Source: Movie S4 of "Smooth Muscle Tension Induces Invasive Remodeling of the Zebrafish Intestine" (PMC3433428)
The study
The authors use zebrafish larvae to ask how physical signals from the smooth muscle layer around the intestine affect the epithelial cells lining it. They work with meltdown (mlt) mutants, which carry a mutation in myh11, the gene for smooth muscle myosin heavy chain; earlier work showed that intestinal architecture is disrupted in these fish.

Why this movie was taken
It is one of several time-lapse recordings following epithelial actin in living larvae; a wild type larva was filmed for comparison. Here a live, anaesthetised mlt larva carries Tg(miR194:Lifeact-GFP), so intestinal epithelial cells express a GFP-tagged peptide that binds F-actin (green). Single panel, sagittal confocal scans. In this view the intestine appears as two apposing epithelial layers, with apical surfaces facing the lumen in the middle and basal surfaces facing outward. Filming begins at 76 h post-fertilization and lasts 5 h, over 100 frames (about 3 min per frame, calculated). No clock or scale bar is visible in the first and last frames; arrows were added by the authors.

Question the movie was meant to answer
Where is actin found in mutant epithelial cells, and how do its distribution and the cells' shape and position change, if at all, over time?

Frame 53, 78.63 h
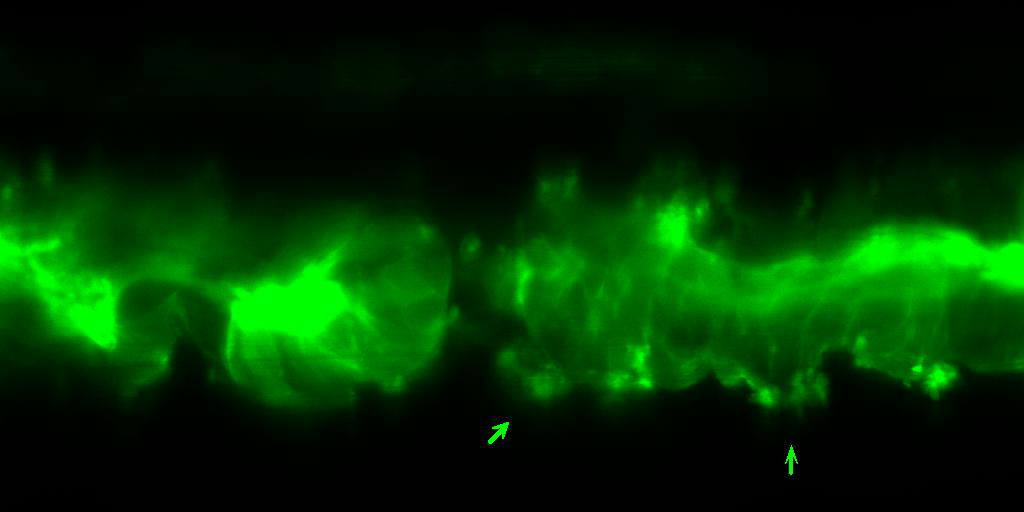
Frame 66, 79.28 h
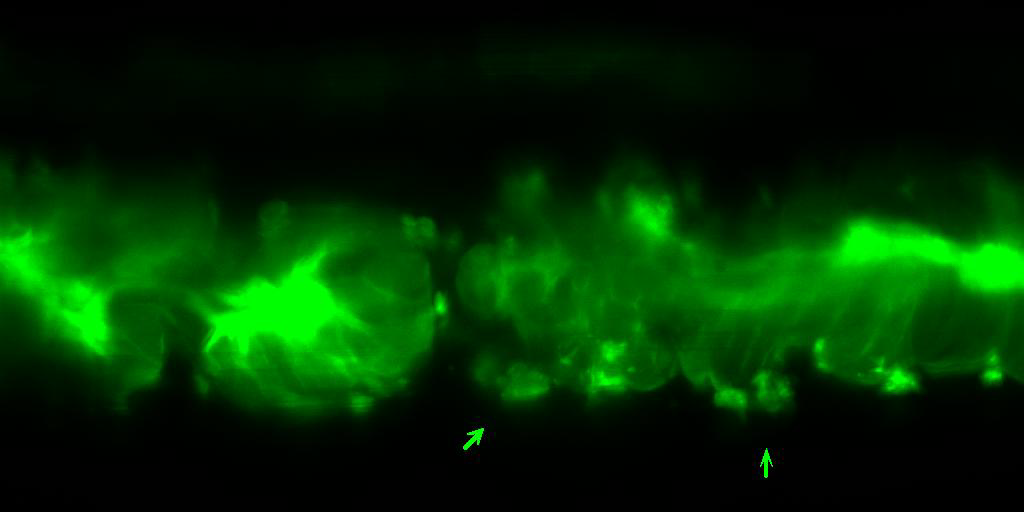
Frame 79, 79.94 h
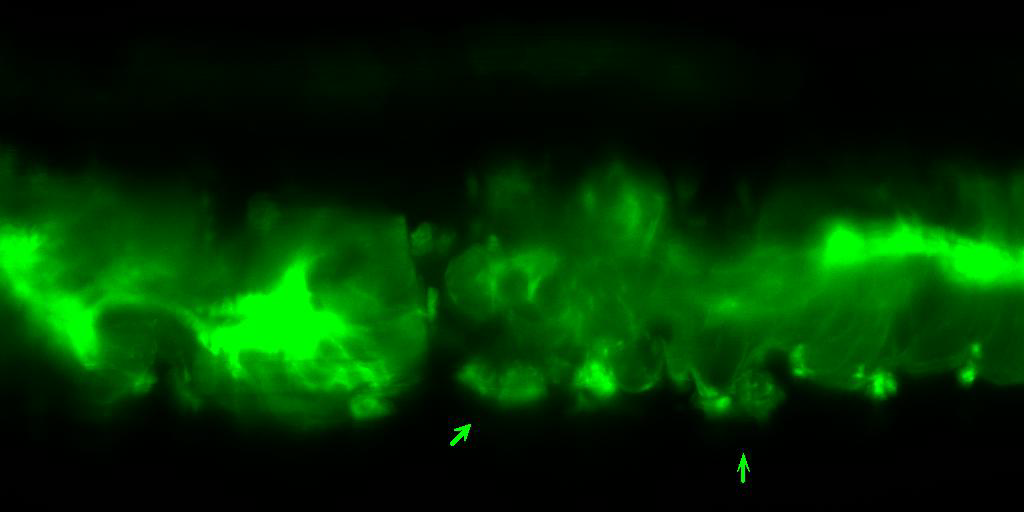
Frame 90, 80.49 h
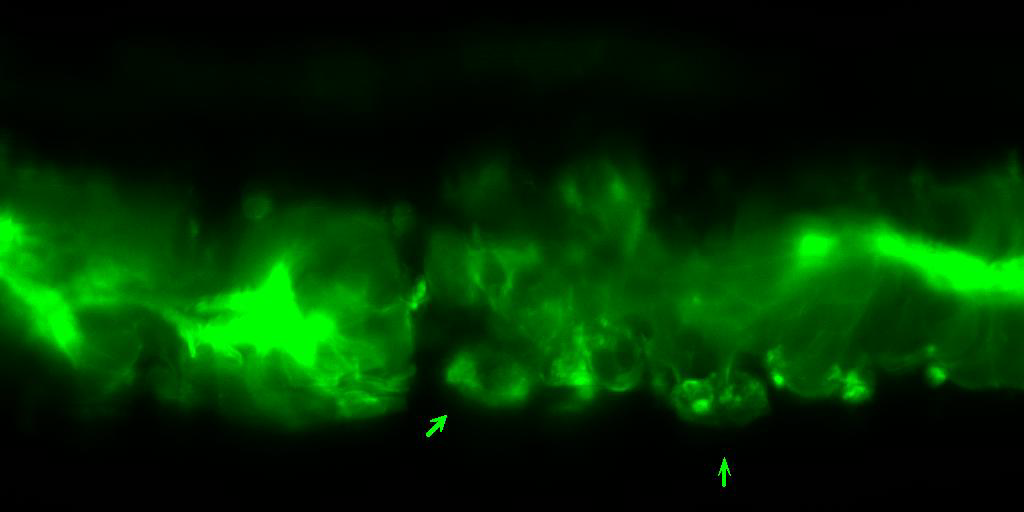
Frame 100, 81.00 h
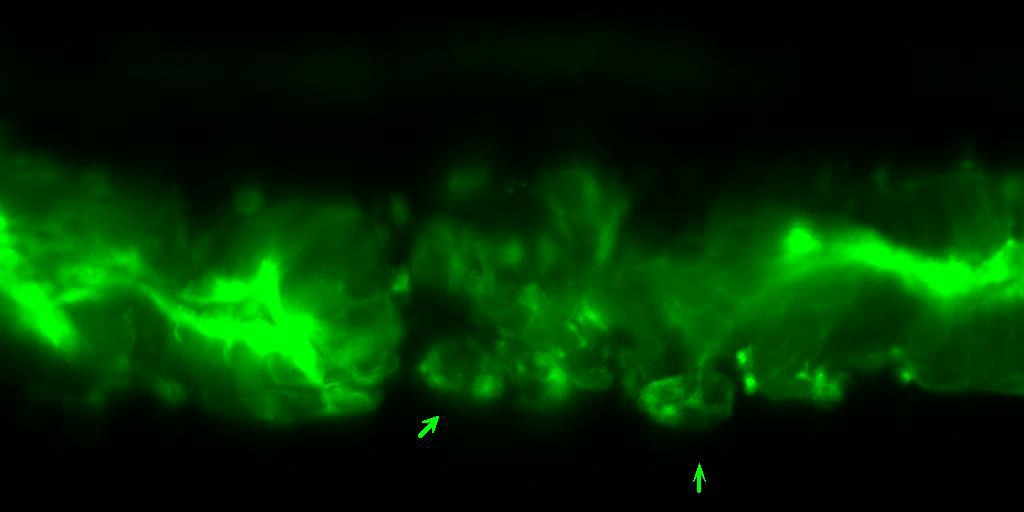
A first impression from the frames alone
Basal bulge becomes a necked body hanging from thin actin stalks, possibly an early step of basal cell exit. Seen: from about 80.14 h the bulge gains a common rounded outline; dark spaces then separate its upper side from the epithelium, while thin strands remain as links. One strand enters between the lobes, ends in a branched foot near 80.7 h and extends deeper into the epithelium by 81.0 h. Inference: the structure has gone from a protrusion on a cell to a body joined by narrow connections, which could be a cell or large cell portion leaving basally, with the stalk as a junction or neck. Two neighbouring cells sharing a junction is an equally simple reading. No detachment is seen.

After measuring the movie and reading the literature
Bulging gut cells stay tied by actin strands
In one mutant fish gut, a rounded two-lobed body bulges from the base of the lining and is still joined to it by thin actin strands when filming ends; it is the lesion the authors already show and label as an invasive cell.

Nothing in this movie can test whether a cell truly leaves: there is no nuclear, laminin or junction label and only one optical plane. What follows concerns one lesion in one larva.

The bulge at the upright arrow is real. Followed from frame 45 to 100, two bright basal knobs become one rounded, two-lobed body. Its area rises from 2505 to 4109 pixels, with 3886 reached by frame 84, so the stated window catches the end of growth. A thin strand enters between the lobes and ends in a small branched foot around frames 92-96. It sharpens at about frame 82, from a contrast of 10 to 19, but the same place read 17 in frames 45-54, so it may be an older border that became clearer. It is not unusual either: 40 of 559 other tissue windows were as strong.

The claim that dark spaces then open is only partly right. The left region is a dim oval already present at frame 45. It darkens from 67 to 46 grey levels, mostly before frame 83, and never nears the background value of 2. It may be a nucleus or cell body above the bulge; that is a guess. The right space is an older cleft that fills in.

Neither of two other mutant movies shows a resolvable stalk. One has rounded basal bodies at both arrows, the other only basal spots; the wild type has neither.

The source paper already uses this event. Seven of seven panels of Figure 2C match the same arrow site turned by 180 degrees, by eye, including lobes, cleft and strand. The authors place an asterisk there for an invasive cell. Figure 2F shows nucleated, actin-positive cells beyond the laminin layer in other larvae, which makes exit plausible here but does not prove it. Against it, active Src produces rounded basal protrusions in wild type cells that do not invade. A later paper states that invasive cells in this mutant do not detach from their neighbours, which fits a body still joined at the last frame. Pinching-off, as in transformed zebrafish skin, is a looser match because no ring or release is seen.

My reading is an invading cell, or parts of two cells, still attached, with the strand as a lateral border (about 65%). All that is left as new is an undiscussed strand in a published panel, so interest is low. Membrane and nuclear labels with z-stacks and longer filming would decide.

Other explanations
1. Two ordinary cell ends or an actin-rich protrusion with no cell body leaving (about 25%). For: the left dim region stays well above background; Fig 4E shows rounded basal protrusions through laminin gaps in caSrc wild type larvae whose cells do not invade; S5's left bulge has brush border folding up into it. Against: the lesion enlarges and rounds, and carries the authors' asterisk.
2. Neck pinching as in basal cell extrusion, leading to release (about 5%). For: narrow link, left region darkens. Against: 0 detachments seen, no constricting ring, right cleft fills, later paper says cells stay attached.
3. Focus drift bringing an out-of-plane cell into view (about 5%). For: one plane, and the darkening and sharpening could both come from focus. Against: the two lobes can be followed continuously from frame 45.

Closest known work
Nearest: PMC3433428 (source, opened): same lesion and same reading as invasion; what is left is only the undiscussed strand. PMC4892660 (opened, passages): same mutant; states invasive cells do not detach from neighbouring epithelial cells, leading to cysts; no live stalk in the passages read. PMC8664939 (opened, passages): live basal cell extrusion of KRas-transformed zebrafish epidermal cells, where an actin ring pinches off the apex; differs in tissue, cause and completed release. PMC6224566 (abstract only): Src-transformed cells split by a ring; different tissue.

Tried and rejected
I first held that the left dark region does not change: its minimum does not, but a fixed disc darkens by about 20 grey levels, mostly before frame 83, so that claim was narrowed. I first held that the strand's contrast doubles from a low start: true against frames 73-81, but frames 45-54 were nearly as high, so it may be sharpening of an older border. The area count of the left region leaked into background in four sampled frames and those values were discarded. A row-by-row strand peak was contaminated by the lobes and replaced by a traced ridge. Comparison windows near bright basal spots reached 41-44, above the strand. Tracing to the brush border failed above about 50 px. The figure match is by eye only. No scale bar, so no micrometre sizes.

